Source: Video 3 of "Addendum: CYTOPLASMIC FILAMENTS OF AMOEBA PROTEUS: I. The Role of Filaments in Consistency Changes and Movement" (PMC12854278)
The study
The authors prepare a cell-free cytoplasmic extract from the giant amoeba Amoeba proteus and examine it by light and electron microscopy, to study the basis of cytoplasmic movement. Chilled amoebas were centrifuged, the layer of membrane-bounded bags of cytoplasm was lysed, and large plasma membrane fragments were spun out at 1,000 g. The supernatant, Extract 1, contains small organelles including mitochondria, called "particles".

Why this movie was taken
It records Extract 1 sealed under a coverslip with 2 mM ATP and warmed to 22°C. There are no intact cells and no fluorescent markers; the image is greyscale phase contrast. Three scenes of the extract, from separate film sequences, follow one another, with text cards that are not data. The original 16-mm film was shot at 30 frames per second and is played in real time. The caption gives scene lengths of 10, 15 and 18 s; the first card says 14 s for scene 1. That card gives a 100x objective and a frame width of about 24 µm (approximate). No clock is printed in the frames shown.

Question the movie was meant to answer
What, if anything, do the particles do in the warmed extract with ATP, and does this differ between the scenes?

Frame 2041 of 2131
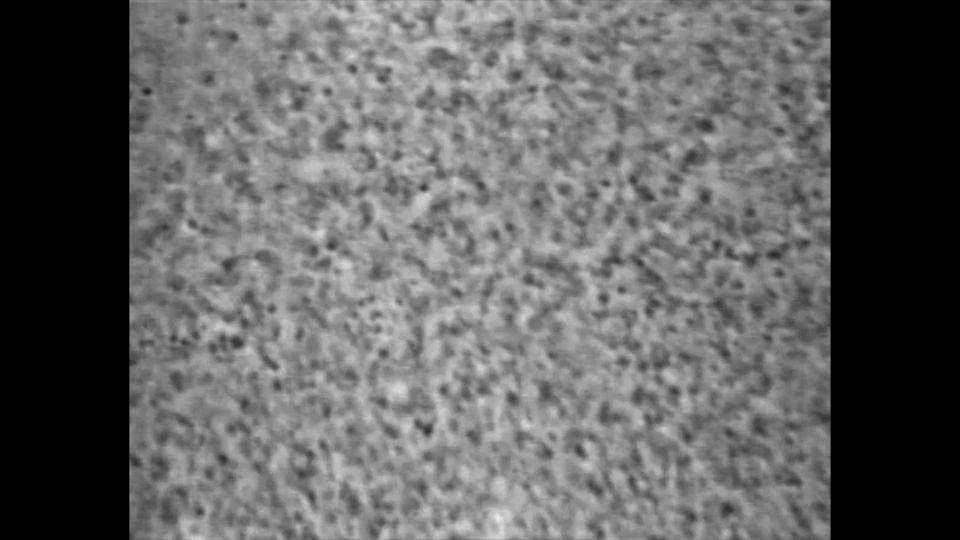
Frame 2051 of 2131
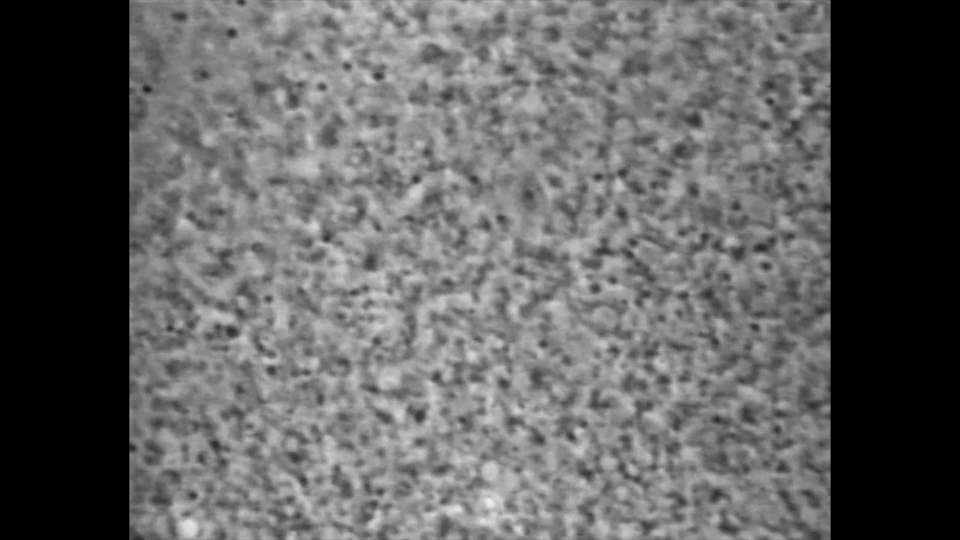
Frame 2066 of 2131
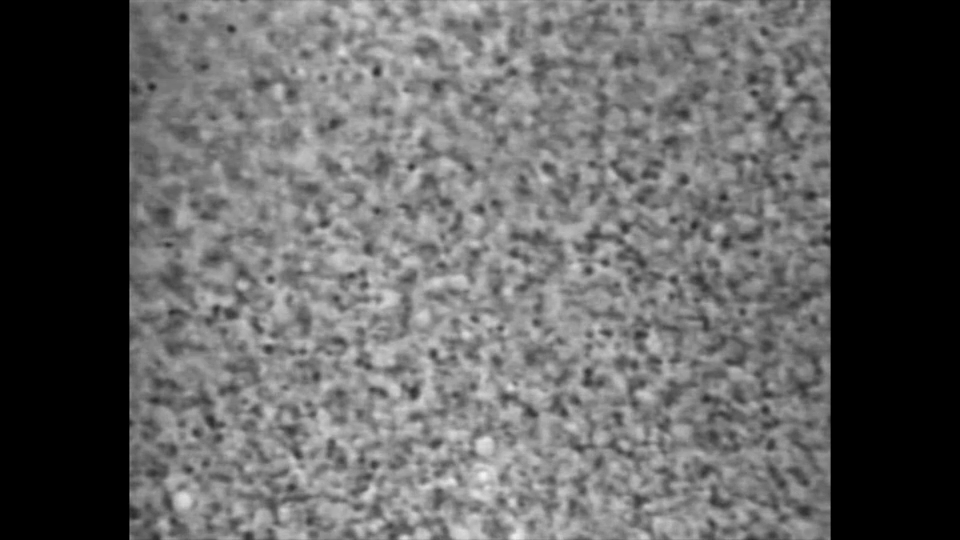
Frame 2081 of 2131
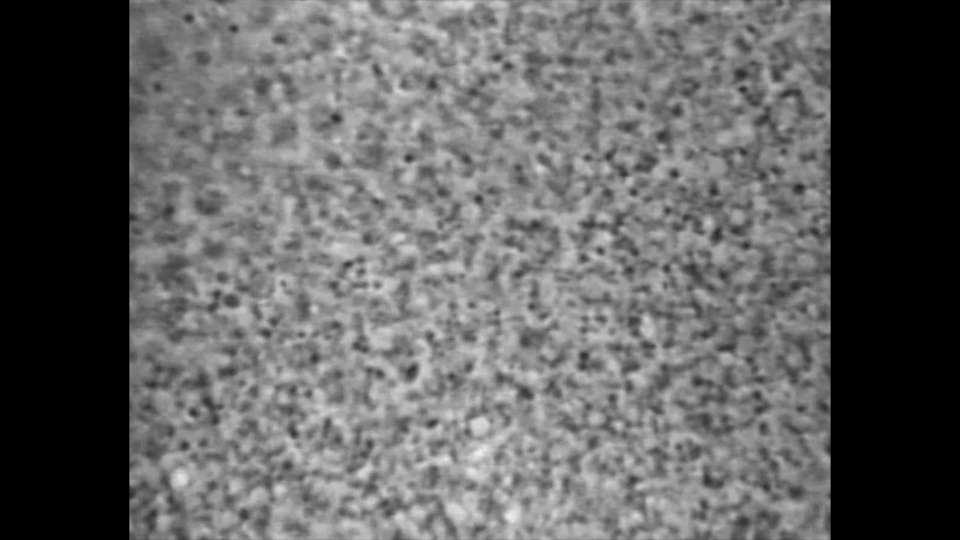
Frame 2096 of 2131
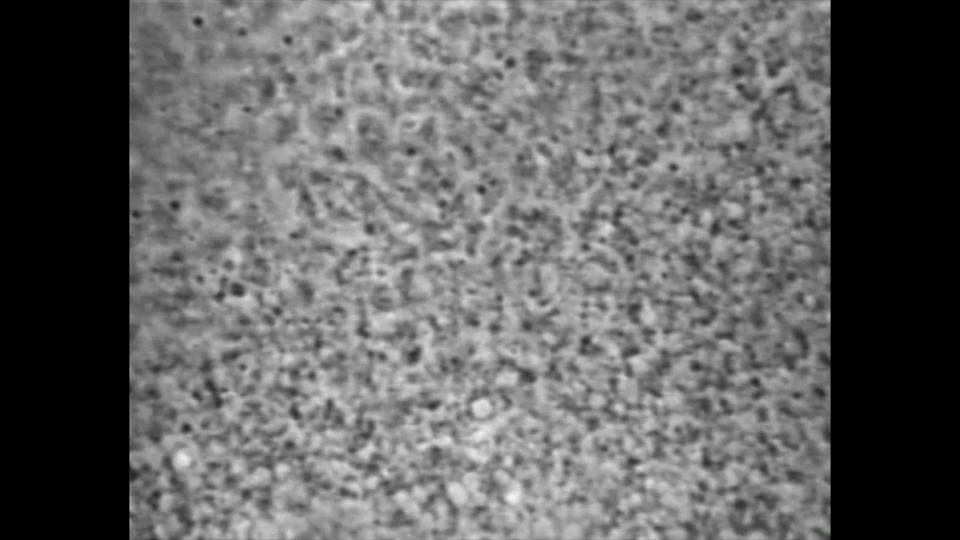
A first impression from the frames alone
The condensing mass shortens almost along one axis while its crosswise spacing is held. The frames show two pale bodies keeping about 10 µm between them across the line of travel, while bodies along that line close by about 4% in each half second or so. Field-averaged crosswise shortening starts at about half the lengthwise rate and falls below a third of it, so the anisotropy grows. An unconstrained isotropic active gel should shrink about equally in all directions. Inference: the mesh may be aligned by the earlier fast flow, held at its sides, or locally stiff between these two bodies. It must also thicken in depth or lose fluid, since it does not bulge sideways.

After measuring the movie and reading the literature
Condensing amoeba extract shrinks unevenly in two directions
In the one condensation caught on film, the amoeba extract shortens about two to four times faster in one direction than across it nearly everywhere in view, and the favoured direction differs from place to place and turns in some places but not in others.

What could not be tested comes first. There is one condensation on film, its edges are out of view, actin is unlabelled and depth is unknown, so cause is inferred throughout. One test also narrowed my first reading: turning of the contraction axis is regional, not general.

The observation itself holds. As the extract condenses at the end of scene 3, it shortens along the image vertical at 0.096 per second and across it at 0.042 in frames 2041-2065; by 2089-2113 these are 0.066 and 0.017, and the ratio has fallen from 0.44 to 0.26. In tracked material, 217 of 235 patches have a late ratio below one half and only 2 exceed 0.8. The method recovers known squeezes and finds almost none in cold extract or earlier in the scene.

The pale bodies flatter the effect. Their spacing falls 2% while pairs along travel close 10-17%, but crosswise shortening between them is a third of that elsewhere, and at upper right the ratio is about 0.6. Growth of anisotropy is clear at left-centre (101 of 117 patches) and absent on the right (36 of 66).

The direction of shortening separates some causes. At left-centre the axis turned from 41° to 85° while material rotated about 3°. On the right it turned the opposite way, by roughly 30°. At lower left it did not turn. An axis fixed in the mesh by earlier flow cannot explain the first two regions, though it could explain the third. A stiff patch between the pale bodies cannot explain a field-wide effect. A general sideways lock fits left-centre but not the right, where both rates fall alike. Passive pile-up fits some regions and times, but the axis departs from the flow by 40-65° in others.

What fits all three regions best is a fan of axes leaning toward a dense area below the frame, straightening with time: gel converging on that area and shortening faster toward it than around it. This is post hoc, and I put it at 40%.

Area falls by over a quarter, so the gel must thicken or lose fluid; spot counts do not decide which.

The addendum reports contraction and concentration of particles, without direction or rate, and its two figures show neither. Boundary-steered anisotropic contraction is known in purified actomyosin, and faster-than-linear inward motion in contracting microtubule networks. This is a new case of a known kind, measured in one event; neither other movie opened offered a repeat.

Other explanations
1. Edges or attachments out of view block crosswise shortening, about 25%. For: left-centre crosswise rate falls by a median 77%, lengthwise by 36%. Against: on the right both fall alike (45% and 42%), so no general sideways lock.
2. Passive pile-up of the incoming stream on a stalled region, about 20%. For: early left-centre axis is a median 10° from the flow, and late right axis 14°. Against: early right axis is 65° from the flow and late left-centre axis 40° (only 11/117 within 20°); strain is spread, not a front. Not excluded: the source is out of view.
3. Filament alignment fixed in the mesh, about 7%: contradicted in two of three regions, not in the third; texture shows no change in alignment (coherence 0.09-0.15), but actin is invisible here.
4. Movement in depth shaping the apparent strain, about 5%. Focal-plane spot density, roughly corrected for crowding, rises about with area loss in three of four quadrants and not in the upper left: no verdict on thickening against fluid loss.
5. Film, lens or tracking artefact, under 3%.

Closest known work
Nearest opened: PMC5067607, light-activated actomyosin gels in which boundaries decide shape change and gels attached along one axis first contract perpendicular to it. Same: in-plane anisotropic contraction without initial filament order. Differs: purified proteins, tens of minutes, hundreds of µm.
PMC4764591 (passages opened): microtubule networks in frog extract contract across a long channel, densify, and move superlinearly faster with distance from the centre, which is the velocity form my explanation needs; different filaments and scale.
PMC6018151 (passages opened): free actomyosin sheets contract isotropically in plane with fluid flow, the unconstrained case the reader assumed.
PMC3734023 (passages opened): Amoeba proteus extract, sol-gel change and shear banding; no strain anisotropy in passages read.
PMC5007339: abstract only.
Left as new: a local strain map of this kind in crude amoeba extract over seconds, with axes that turn differently by region.

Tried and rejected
My first draft said that crosswise shortening shuts off and the axis swings about 45° for the material in general. The regional test narrowed this to left-centre: the right turned the other way with little change of ratio, and lower left did not turn. On the shorter window from 2013, only 58 of 117 left-centre patches turned >20°. The right and lower-left groups could be followed only from 2013 and lost 22/88 and 13/65 patches. First control script returned nothing and was rerun. Alternating fast and slow steps look like film-to-video cadence and were averaged over. Scenes 1-2 were uninformative (irregular flow, poor fits). Spot-density and texture tests were inconclusive or negative.

